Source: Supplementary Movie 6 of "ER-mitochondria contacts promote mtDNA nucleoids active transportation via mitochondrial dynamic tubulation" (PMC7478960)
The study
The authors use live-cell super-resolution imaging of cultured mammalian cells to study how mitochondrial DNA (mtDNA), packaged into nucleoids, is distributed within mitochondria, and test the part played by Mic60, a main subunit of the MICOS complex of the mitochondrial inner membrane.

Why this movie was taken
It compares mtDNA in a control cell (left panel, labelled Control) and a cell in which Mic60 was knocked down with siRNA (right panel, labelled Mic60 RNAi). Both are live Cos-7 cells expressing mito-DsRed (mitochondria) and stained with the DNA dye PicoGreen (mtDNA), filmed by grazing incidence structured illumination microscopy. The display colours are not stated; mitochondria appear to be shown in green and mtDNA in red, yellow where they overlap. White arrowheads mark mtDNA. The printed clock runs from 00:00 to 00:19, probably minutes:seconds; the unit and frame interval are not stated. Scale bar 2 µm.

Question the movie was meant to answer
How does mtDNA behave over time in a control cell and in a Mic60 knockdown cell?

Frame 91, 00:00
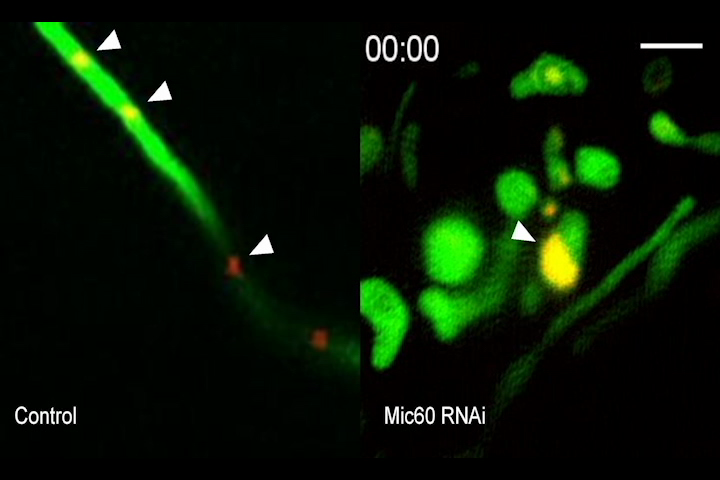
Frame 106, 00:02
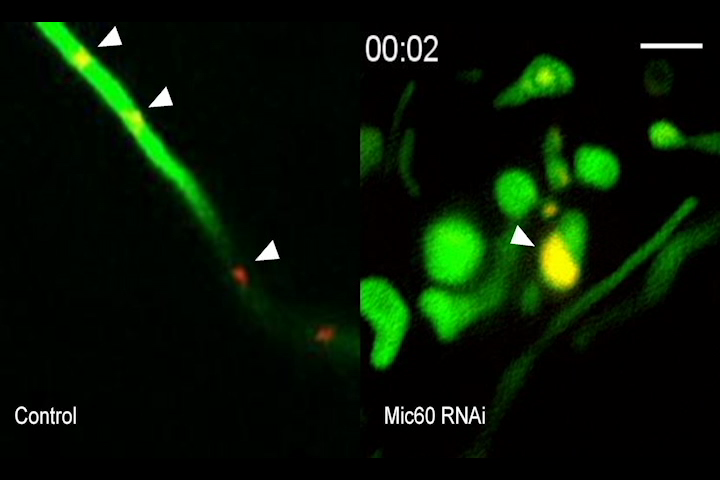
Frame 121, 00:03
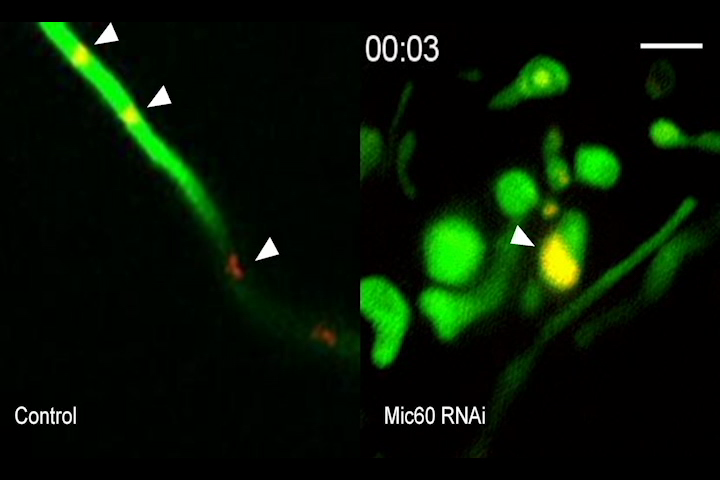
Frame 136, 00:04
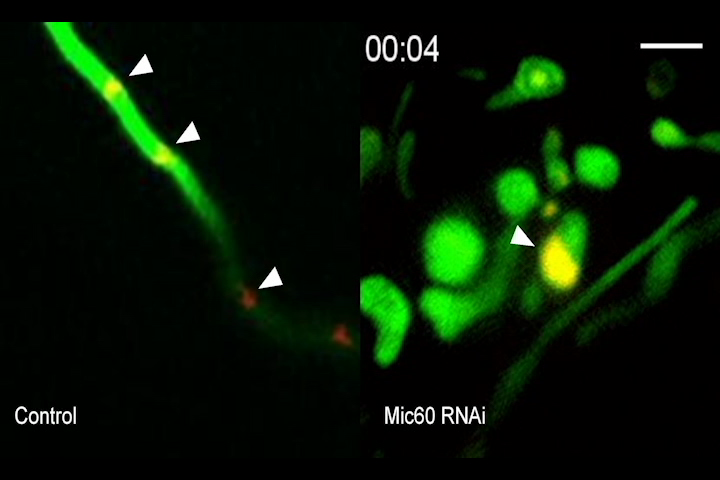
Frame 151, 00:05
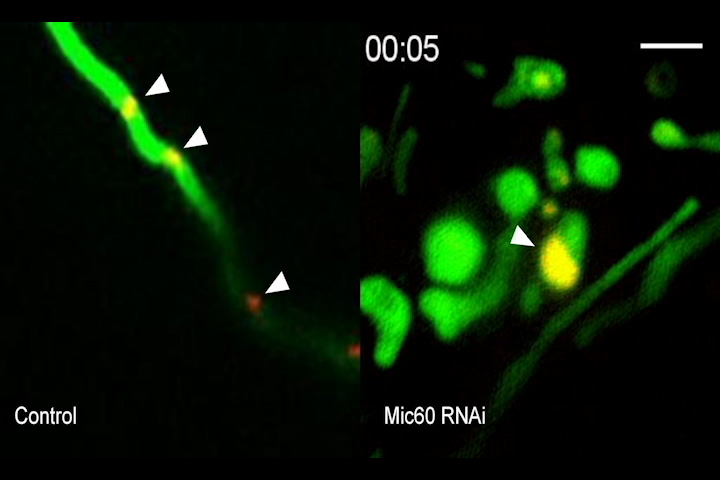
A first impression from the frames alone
Adjacent nucleoid gaps change in opposite directions, by more than tilt or bending easily explains. The frames show the gap between the first and second nucleoids growing from about 2.4 to 3.8 µm, while the gap between the second and third falls from about 6.1 to 4.0 µm. In several intervals one widens as the other narrows, for example at 00:07, 00:15, 00:16 and 00:17. The second gap has already fallen to about 4.5-4.7 µm before the last fast run. By geometry, tilt alone would need a height difference above 4 µm along that stretch, although grazing incidence normally excites only a layer of about 1 µm. The late bend adds little path length. The first gap also grows as it enters the dimmer stretch, the opposite of foreshortening by a tubule dipping away. Inference: either the tubule is stretched above and compressed below the second nucleoid, or that nucleoid moves relative to the matrix around it. Either would mean that control mtDNA spacing is not set by rigid carriage.

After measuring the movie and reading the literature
MtDNA clumps travel together but not rigidly
In one control cell, three clumps of mitochondrial DNA slide along one thread-like mitochondrion mostly together, yet the gaps between them change by 1 to 2 micrometres as seen from above; the movie cannot say whether the thread tilted, stretched, or let the clumps slip inside it.

Clumps of mitochondrial DNA (nucleoids) in this control cell ride a long mitochondrion as it slides through the field. In the one trio available (1 cell, 1 tubule, 17 images), the gaps do change as the reader said. Along the midline the first goes from 2.4 to 3.8 µm and the second from 6.15 to 4.2 µm. Different detection settings move a gap by at most 0.017 µm, and static bodies in the knockdown panel give steps of 0.02 µm against about 0.4. Noise is not the cause.

The tests the interpretation needs most, 3D path length and marks in matrix or membrane, cannot be run here. Those that can be run weaken it. Opposite changes occur in 12 of 16 intervals, but both gaps share the middle nucleoid, and shuffled steps give nearly the same correlation (mean -0.56; p=0.31). The net changes look steep, but randomly flipping the steps gives p=0.46 and 0.22, and before the last two images p=0.85 and 0.25. A directed, coupled stretch and compression is not shown.

Depth is a real rival for the second gap. The dim stretch is fixed in the image, its edge staying within about 0.5 µm while the second nucleoid crosses it. A hump about 2 µm high, not over 4, could hide the loss by 00:07 (inference). Brightness gives conflicting answers: as this gap shrinks the third nucleoid's green surroundings brighten (rho=-0.57), but its DNA signal dims (rho=0.53 to 00:17).

The first gap is harder to explain by depth. It rises from 2.24 to 3.53 µm between 00:05 and 00:07, with both nucleoids in the bright stretch; the reader's link to entry into the dim stretch holds only at the end. Tilt would need about 2.7 µm of height. Saturated green prevents a direct check.

What is seen is mainly carriage together: step correlations of 0.76-0.90. I infer a smaller fluctuating non-rigid part, at about 65%, from strain or slippage in equal measure. In 1 pair in 1 of 4 other movies, a gap on an in-plane tubule widens from 2.20 to 2.96 µm.

The source paper already reports nucleoids out of step with tubules and moving in a static network, and its Fig. 5e shows non-parallel control tracks. Supplementary Fig. 10 has stills only. Another paper reports nucleoids in one mitochondrion attaching, moving together and detaching. Only this trio's gap lengths are new.

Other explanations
1. Out-of-plane path hides length. About 45% as the main cause of the N2-N3 shortening, about 20% for N1-N2. For: the dim edge is fixed in the image while the tubule slides through it, with no clear narrowing and broadening at the far bend; N2 red peak falls 202 to 127 as it crosses; N3 red peak falls as N2-N3 shortens (rho=+0.53, p=0.04 to 00:17; +0.34, p=0.18 for all). A hump about 2 µm high could hide 6.1 in 4.8 µm; the reader's >4 µm applies to single tilt. Against: green at N3 rises as the gap shortens (rho=-0.57, p=0.017 all; -0.47, p=0.08 to 00:17); no second trough between N2 and N3. Bleaching could also lower N3 red; not tested.
2. Undirected fluctuation rather than a trend: not excluded (p=0.22-0.85); still non-rigid in projection.
3. Localisation noise or chord error: <3%.
4. N3 exchanged: about 15% at 00:17-00:18 (N3 jumps 1.86 µm, N4 at frame edge; but N2 moves 1.48 µm), <5% earlier.
5. Coupled stretch-compression about N2: not supported by the shuffle (p=0.31).
6. Stage drift or uneven clock: cannot change gaps within one image; speeds are unsafe (inference).

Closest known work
Nearest: PMC7478960 (source, opened in passages and figures): nucleoids not locked to tubules, same cells; differs in tracking one nucleoid against a tubule tip or network, not neighbouring gaps.
PMC5595809 (opened in passages): nucleoids in one HeLa mitochondrion attach, move together and detach about 2 times per nucleoid in 2 min without fission or fusion, so variable spacing is known; differs in not giving paired gaps during bulk sliding.
PMC6143240 (opened in passages): SIM nucleoid tracking without mitochondrial contours.
PMC13627768 (review, opened in passages): spacing reset by pearling; I saw no pearling here.
PMC10008531 (opened in passages, little relevant returned); its reference to De Rossi 2018 on retracting rod-like mitochondria is an unopened lead. PMC8610998: abstract only.
Left as new: only the gap lengths of one trio during sliding (1 tubule).

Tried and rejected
Frame-by-frame anticorrelation as evidence: rejected by shuffle. Linear-trend p values as evidence of direction: rejected by sign flip. N3 brightening as proof against a dip: withdrawn, because its red peak goes the other way. Dimming as a thin-tube constriction: no narrowing seen, but saturation makes widths rough. First peak finder crashed and found wall bleed-through; replaced. First Movie 3 finder caught the scale bar; redone; frames after 221 not used because the lower nucleoid nears the frame edge. Mechanics search returned nothing relevant.

